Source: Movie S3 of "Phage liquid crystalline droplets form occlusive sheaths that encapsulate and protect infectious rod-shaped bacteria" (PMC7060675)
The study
The authors purify Pf4, a filamentous phage about 6 nm wide made by the bacterium P. aeruginosa, and combine cryo-electron microscopy, light microscopy and reconstitution to study its structure, its assembly with biopolymers into liquid crystalline droplets (called tactoids), and its role in antibiotic tolerance.

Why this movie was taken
It is a photobleaching (FRAP) experiment on reconstituted droplets in a capillary, with no bacteria described in the sample. Droplets are made by mixing Alexa-488-labelled Pf4 with sodium alginate (the label is stated for the droplet assays in general, not in this legend). A small region of one droplet is bleached several times with the laser at 50% power and imaged at 1.5% power on a confocal microscope. The legend says bleaching events are labelled. Single panel, background subtracted; colour codes fluorescence intensity (yellow high, blue low). The printed clock runs from 0 to 155 s over 100 frames, about 1.6 s apart on average. Scale bar 5 µm.

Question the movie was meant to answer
What happens to the fluorescence in the targeted region and in the rest of the droplet after each bleach, and over what time?

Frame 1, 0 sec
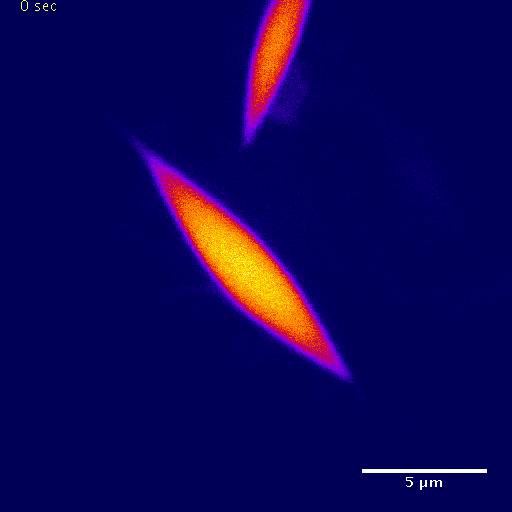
Pf4 virions, stiff negatively charged filaments about 6 nm wide and probably microns long, have condensed out of the alginate solution into dense spindle-shaped droplets. Alginate, also negatively charged, probably drives this by depletion: the polymer gains free volume when the rods pack side by side. In other rod-like virus systems, the rods align along the long axis and converge toward the tips, because bending them around a round end costs more than the extra surface of a spindle. Alignment itself is not resolved here; the pointed shape, about 13 µm long and 3 µm wide, is what suggests it.

The Alexa-488 label reports where phage is. It is concentrated in this tactoid and a neighbour, with almost none in the surroundings, so the phage-rich and phage-poor phases are well separated. Signal fades smoothly toward the edges and tips, probably because the droplet is thinner there, rather than because phage is sparser.

No bleached patch is visible, so this appears to be the starting state. Bleaching will destroy dye in a small region without removing phage. If virions can slide past one another, unbleached ones should refill the patch while the rest of the droplet dims; if they are locked in place, the dark patch should persist. The neighbour can serve as a control for imaging fade.

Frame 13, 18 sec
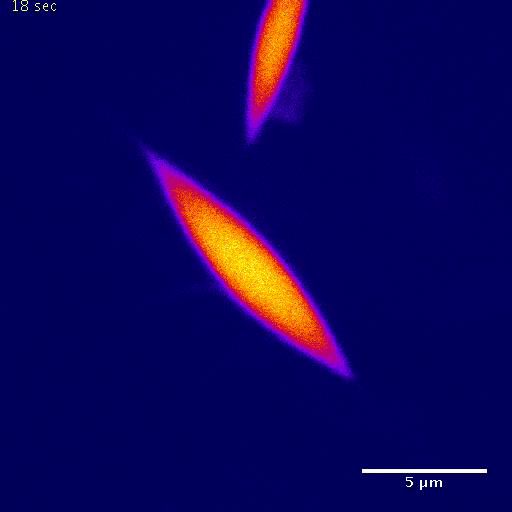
The tactoid stays in its starting state: over these 18 s no bleached patch appears, and the labelled Pf4 keeps the same spindle outline and the same bright core.

The droplet does lose ground to its neighbour, which brightens relative to it by roughly 10% within about 15 s, before any pulse. The display appears to be rescaled to the brightest droplet in each frame, so the target's own steady brightness proves little. Repeated imaging, a small focus shift, or movement of the neighbour could each cause the change. The neighbour is therefore only a rough control, and a shared fade would be hidden; small later losses should be read with caution.

The droplet does not visibly grow or fuse with its neighbour. Phage-rich and phage-poor phases thus seem close to balance on this timescale, and the slight changes at the tips are probably drift or tilt in the capillary.

A steady shape does not mean the virions are still. While every region carries the same label, filaments could slide along one another throughout the spindle without changing the signal. Only a bleached patch can separate a fluid droplet from a locked bundle.

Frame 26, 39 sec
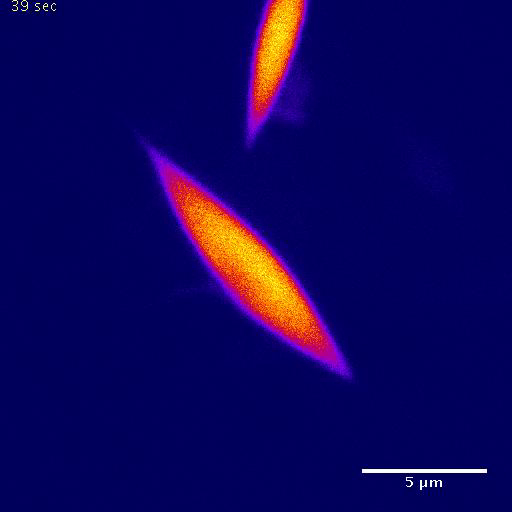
The first bleach, labelled at 31 s, destroys dye in a spot about 1 µm wide on one flank at mid-length, and Pf4 begins refilling it within seconds. Signal there falls to about half of its starting level relative to the ends of the droplet, and is back to roughly three quarters by 39 s, so a clear shallow deficit remains. The outline is unchanged, which argues against loss of phage.

The rest of the droplet shows where the refill comes from. The droplet as a whole loses about a fifth of its signal in the pulse frame and then stays nearly level against the neighbour, while its two distal halves keep dimming, by about 10% over the next 8 s, as the site recovers. This is what exchange of bleached and labelled virions inside a closed droplet predicts. Reversible recovery of the dye would raise the total instead, so it can be at most a small part. This favours a fluid, probably nematic, interior over a locked bundle.

The neighbour's sudden apparent brightening coincides with the bleach, so it reflects display rescaling rather than phage gain.

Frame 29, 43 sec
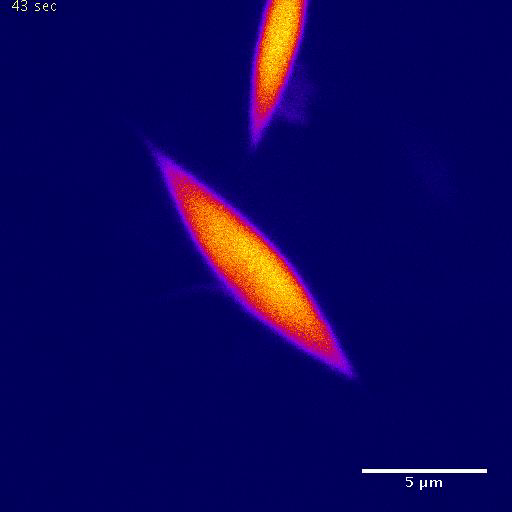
The Pf4 virions keep mixing, and the droplet enters a slower phase of evening out. The deficit at the bleached flank shallows only slightly, to about a fifth below its former level relative to the droplet ends by 43 s. Both distal halves have by now dimmed about equally, roughly 10% since the pulse, as labelled virions trade places with bleached ones. No new bleached patch appears.

The strongest signal still sits off-centre, toward the flank opposite the bleach, and that flank has lost less than the more distant ends of the spindle. In nematic suspensions of the related phage fd, rods slide along their axis much faster than they move sideways. Similar motion here would carry bleached virions along the flank before they cross the droplet, and would explain why the ends feel the bleach sooner than the near side opposite.

The droplet keeps its spindle outline and shifts slightly together with its neighbour, so that movement is drift. Exchange therefore seems to occur inside a stable droplet, with its shape probably maintained by surface tension and rod alignment.

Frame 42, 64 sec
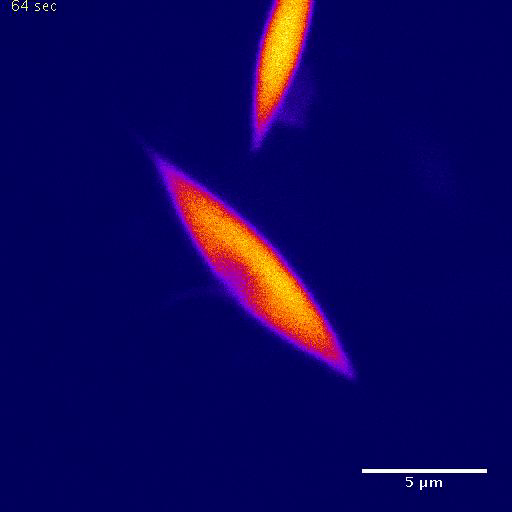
The Pf4 virions slow to a near-plateau in their first round of mixing, then a second bleach, labelled at 62 s, destroys dye at the same flank. Between 43 and 61 s the deficit there shrinks only slowly, and at 61 s the flank is still about a fifth dimmer than the opposite one. Exchange along the droplet has therefore gone much further than exchange across it, so the off-centre core is mostly leftover bleaching, and part of the phage may hardly move on this timescale. In other photobleaching of Pf4 tactoids, close to half of the signal did not return within an experiment of about 46 s [PMC10730611].

The new dark patch is deeper than the first, at about half the level of the droplet ends by 64 s, because it starts from an incomplete recovery. The opposite flank stays bright. Dimming extends along the bleached flank on both sides of the spot, as expected if virions slide along their axes, although stray bleaching may add to it.

The spindle keeps its pointed form, again arguing for dye loss without phage loss. The neighbour's renewed apparent brightening with the pulse supports display rescaling.

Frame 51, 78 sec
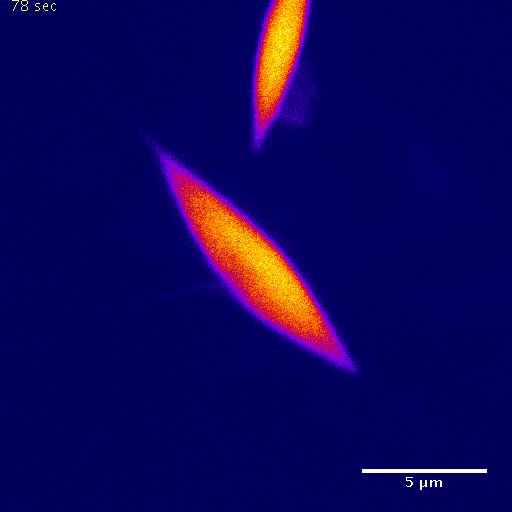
The Pf4 virions refill the second bleach site as they did the first, so the droplet interior stays fluid after a repeated laser pulse. Relative to the droplet ends, the patch rises from about 0.43 at the pulse to 0.64 by 69 s and 0.73 by 78 s, when the bleached flank is still about a third dimmer than the opposite one.

The fast phase probably reflects nearby labelled virions sliding in along their axes, since the fading patch broadens along the flank. The slow phase would then be sideways exchange, as the first round suggested. Pf4 is about 3.8 µm long [PMC10730611], several times the bleached spot, so each pulse marks only a segment of each virion, and a slide of a fraction of its own length is enough to refill it. The broadening of the patch in round one suggests diffusion of only a few hundredths of a µm²/s along the axis, a rough figure.

The rest of the droplet again pays for the refill: the distal halves dim by several percent after the pulse while the droplet's total stays nearly level, which argues against dye recovery as the main cause. The spindle has become very slightly shorter since the start, but it keeps its form.

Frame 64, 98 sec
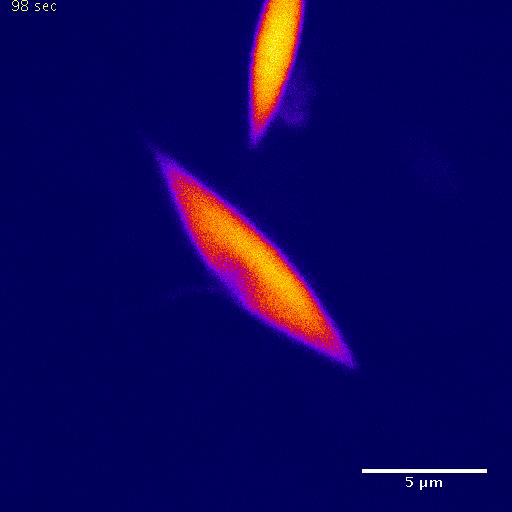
The Pf4 virions recover only part of the second bleach before a third pulse, labelled at 94 s, destroys dye at the same flank. Between 78 and 92 s the leftover deficit shrinks slowly, and at 92 s the bleached flank is still more than a quarter dimmer than the opposite one, against about a fifth at the end of the first round. Deficits are therefore building up from pulse to pulse. Sideways exchange, if it is the slow phase, needs longer than the 30 s between pulses.

The new dark patch drops to about a third of the level of the droplet ends, deeper than before because it starts lower, and has risen to about half by 98 s. It lies in a longer shallow trough drawn out along the flank, while the opposite flank stays bright. That asymmetry again fits virions sliding faster along their length than across it.

The droplet now looks clearly dimmer than its neighbour, well away from the patch too. Its closed pool of labelled phage is probably being diluted with bleached virions, though stray bleaching may contribute. The relative dimming is already apparent at 92 s, before this pulse, so it cannot all come from this patch spreading. The outline persists, so the phage itself stays.

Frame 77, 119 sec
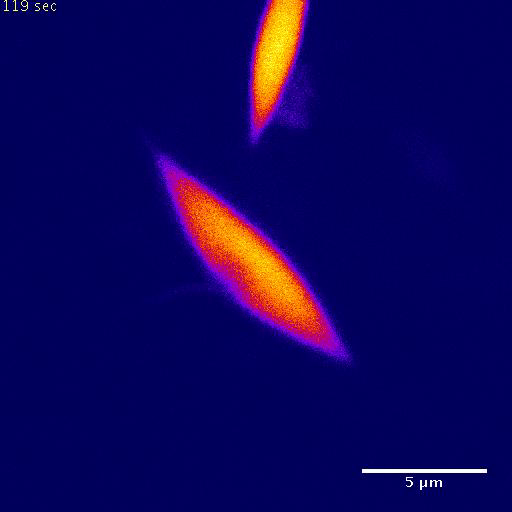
The Pf4 virions refill the third bleach site, again in a fast phase and then a slow one. Relative to the droplet ends, the patch rises from about half at 98 s to 0.6 by 105 s and about two thirds by 119 s, with no new bleach visible. The bleached flank remains nearly 40% dimmer than the opposite one.

Roughly 24 s after the pulse this deficit is deeper than at the same stage of the second round, but the pulse also started from a lower level. About 70% of the signal removed by each pulse has returned at this stage in both rounds. Mobility along the flank therefore seems little changed so far, and the deepening notch is mainly the sum of deficits that never evened out. Lasting photodamage is possible but not required yet.

The droplet stays dimmer than its neighbour, consistent with a closed, increasingly bleached phage pool. Its spindle has also changed: it is now almost 1 µm shorter than at the start and slightly wider, with almost the same outlined area. Phage is thus probably retained while the droplet slowly rounds up, as surface tension would drive if rods can rearrange; a focus shift could contribute.

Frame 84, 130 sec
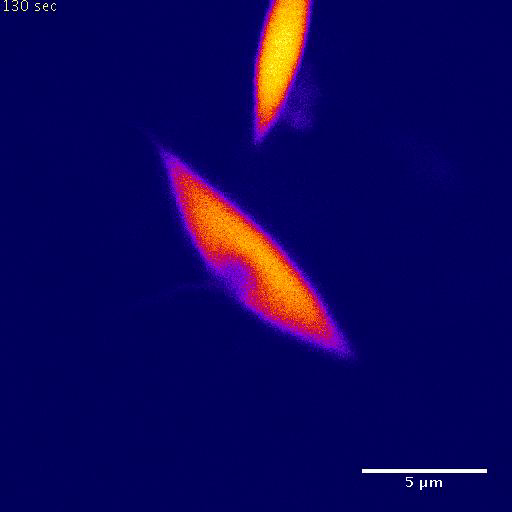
The Pf4 virions are only partly through their slow third round of mixing when a fourth bleach destroys dye at the same flank. The old deficit barely changes from 119 to 124 s; the labelled pulse at 125 s then cuts the site to about 0.3 of the level of the droplet ends and leaves a patch wider than the roughly 1 µm target, from stray light, virions moving during the pulse, or earlier leftover bleaching.

Refilling is slower this time. The patch rises only to under 0.4 by 130 s, whereas some 5 s after the second pulse it had regained much more, from 0.43 to about 0.6. Bleached virions accumulated nearby probably dilute the incoming label, and a stronger effective dose or light-induced crosslinking of filaments could add to this. Exchange as fast as in the early rounds therefore no longer holds here.

The patch stays compact rather than clearly stretching along the flank, so faster sliding along the rods, suggested by the earlier rounds, is not visible at this site now. The droplet as a whole dims slightly further relative to the neighbour, while faint signal still traces the unbroken flank, so phage is probably retained as its labelled pool shrinks.

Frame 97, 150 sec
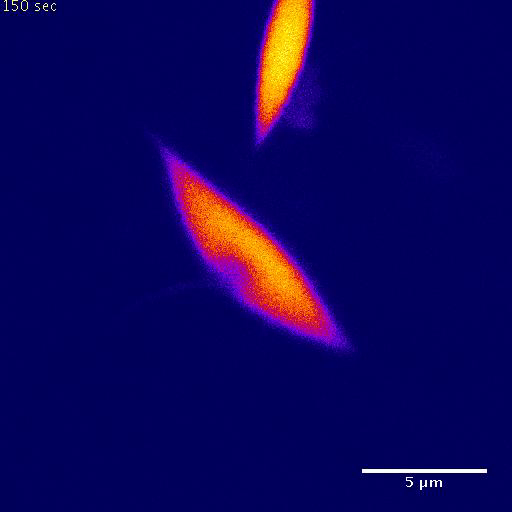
The Pf4 virions at the fourth bleach site exchange only slowly. Relative to the droplet ends, the patch creeps from about 0.38 at 130 s to 0.45 at 150 s, some 25 s after the pulse. Only about 40% of the signal this pulse removed has returned, against roughly three quarters at the same stage of the second and third rounds. It stays compact on the same flank, and no new bleach appears.

Dilution by bleached virions alone does not explain this: it would lower the final level, yet freely moving virions should still even out the difference between patch and surroundings. Filaments at this site have therefore probably become less mobile, perhaps crosslinked or tangled by repeated laser damage. An intrinsic slow fraction may contribute, since Pf4 tactoids recover only about half their signal in other photobleaching work [PMC10730611]. Local phage loss is possible too, but the flank is not pinched inward at the site.

The rest of the droplet holds nearly steady relative to its neighbour, so any loss of mobility seems local. The spindle keeps shortening and widening slowly, so the droplet as a whole is still able to rearrange. The early rounds remain the better evidence for a fluid interior.

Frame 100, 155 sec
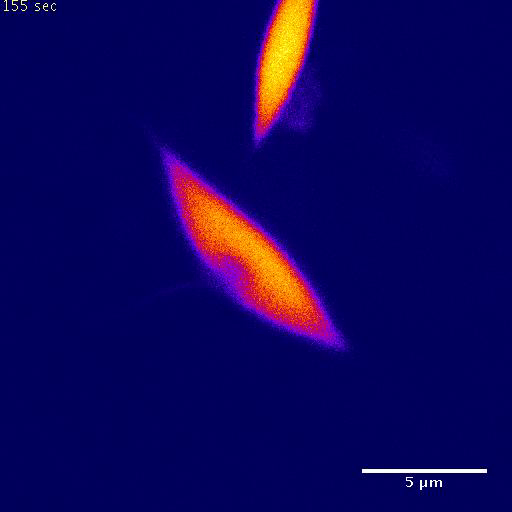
The Pf4 virions at the fourth bleach site show no clear further exchange over these last 5 s. The patch keeps its size, depth and place on the flank at 155 s, about 30 s after the pulse, at a little under half the level of the droplet ends; after the same time, the first two rounds had returned to about 0.9 and 0.8. This supports a local, probably laser-induced loss of mobility rather than the same mixing seen earlier; 5 s is too short to exclude a very slow recovery.

A faint strand meets the flank at this site, possibly a thin phage bundle drawn out or tethered there, but its origin and any link to the patch are unclear.

The rest of the spindle stays smooth and dimmer than its neighbour, consistent with labelled virions having mixed through it earlier. The spindle is now about 11 µm long, more than 1 µm shorter than at the start, and slightly wider with the same outlined area, as in a fluid droplet slowly rounding up without losing phage. Overall, the droplet behaves as a fluid with slow sideways exchange, and repeated pulses leave one persistent defect without breaking its shape.

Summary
Stiff Pf4 virions condense from alginate, probably by depletion, into phage-rich spindles. Their pointed shape suggests, but does not show, rods aligned along the long axis. Laser pulses labelled at 31, 62, 94 and 125 s destroy dye in a 1 µm spot on one mid-length flank, making virion movement visible. After each of the first three pulses, labelled virions return about 70 to 80% of the removed signal in 30 s, roughly half of that within 3 to 6 s. The ends of the droplet dim meanwhile and its total stays level, so rods exchange inside a closed droplet. Recovery is never complete: the bleached flank is about 20, 27 and 40% dimmer than the opposite one just before the next pulse. The fourth pulse leaves a compact patch that recovers less than half of its loss by 155 s, probably because filaments there became less mobile. The spindle also shortens from about 12.4 to 11 µm and widens slightly at constant area, as if rounding up.

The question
Largely answered. Relative to the droplet ends, the targeted region falls to about 0.48, 0.43, 0.33 and 0.3, and returns to 0.88 (61 s), 0.80 (92 s), 0.65 (124 s) and 0.46 (155 s). The first pulse removes about a fifth of the whole droplet's signal; the distal halves then lose about 10% over the next 8 s while the site refills, and smaller losses follow later pulses. The opposite flank loses less than the ends, so exchange along the droplet outpaces exchange across it. Display rescaling, and a neighbour that was already brightening relative to the target before the first pulse, make the absolute losses approximate. A level total makes reversible dye recovery an unlikely main cause.

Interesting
Recovery weakens with repetition. The fourth patch stays compact to 155 s, which could mean virions crosslinked by photodamage, local phage loss, or a slow fraction laid bare; in other work nearly half of Pf4 in tactoids was immobile after bleaching [PMC10730611]. I am confident of the persistence, not the cause. Testing: single pulses matched to the cumulative dose, oxygen scavengers, and a second, unbleached phage label.

The spindle shortens by roughly 11% and widens by about 11%. Constant area argues against phage loss and simple dimming; relaxation toward a less stretched shape under surface tension is a likely reading. Shortening is slow before the first pulse and faster later, so a laser effect is possible, as is a focus shift, since the visible part of the neighbour broadens too. That droplet leaves the field, so its length cannot be compared. Testing: z-stacks with polarisation imaging, including unbleached droplets.

A faint strand meets the bleached flank from the first seconds, so the pulses did not create it. It could be a thin phage bundle that tethers the droplet or feeds it virions. Its presence is fairly clear, its identity speculative. Testing: bleach the strand alone, and examine similar strands by cryo-EM.

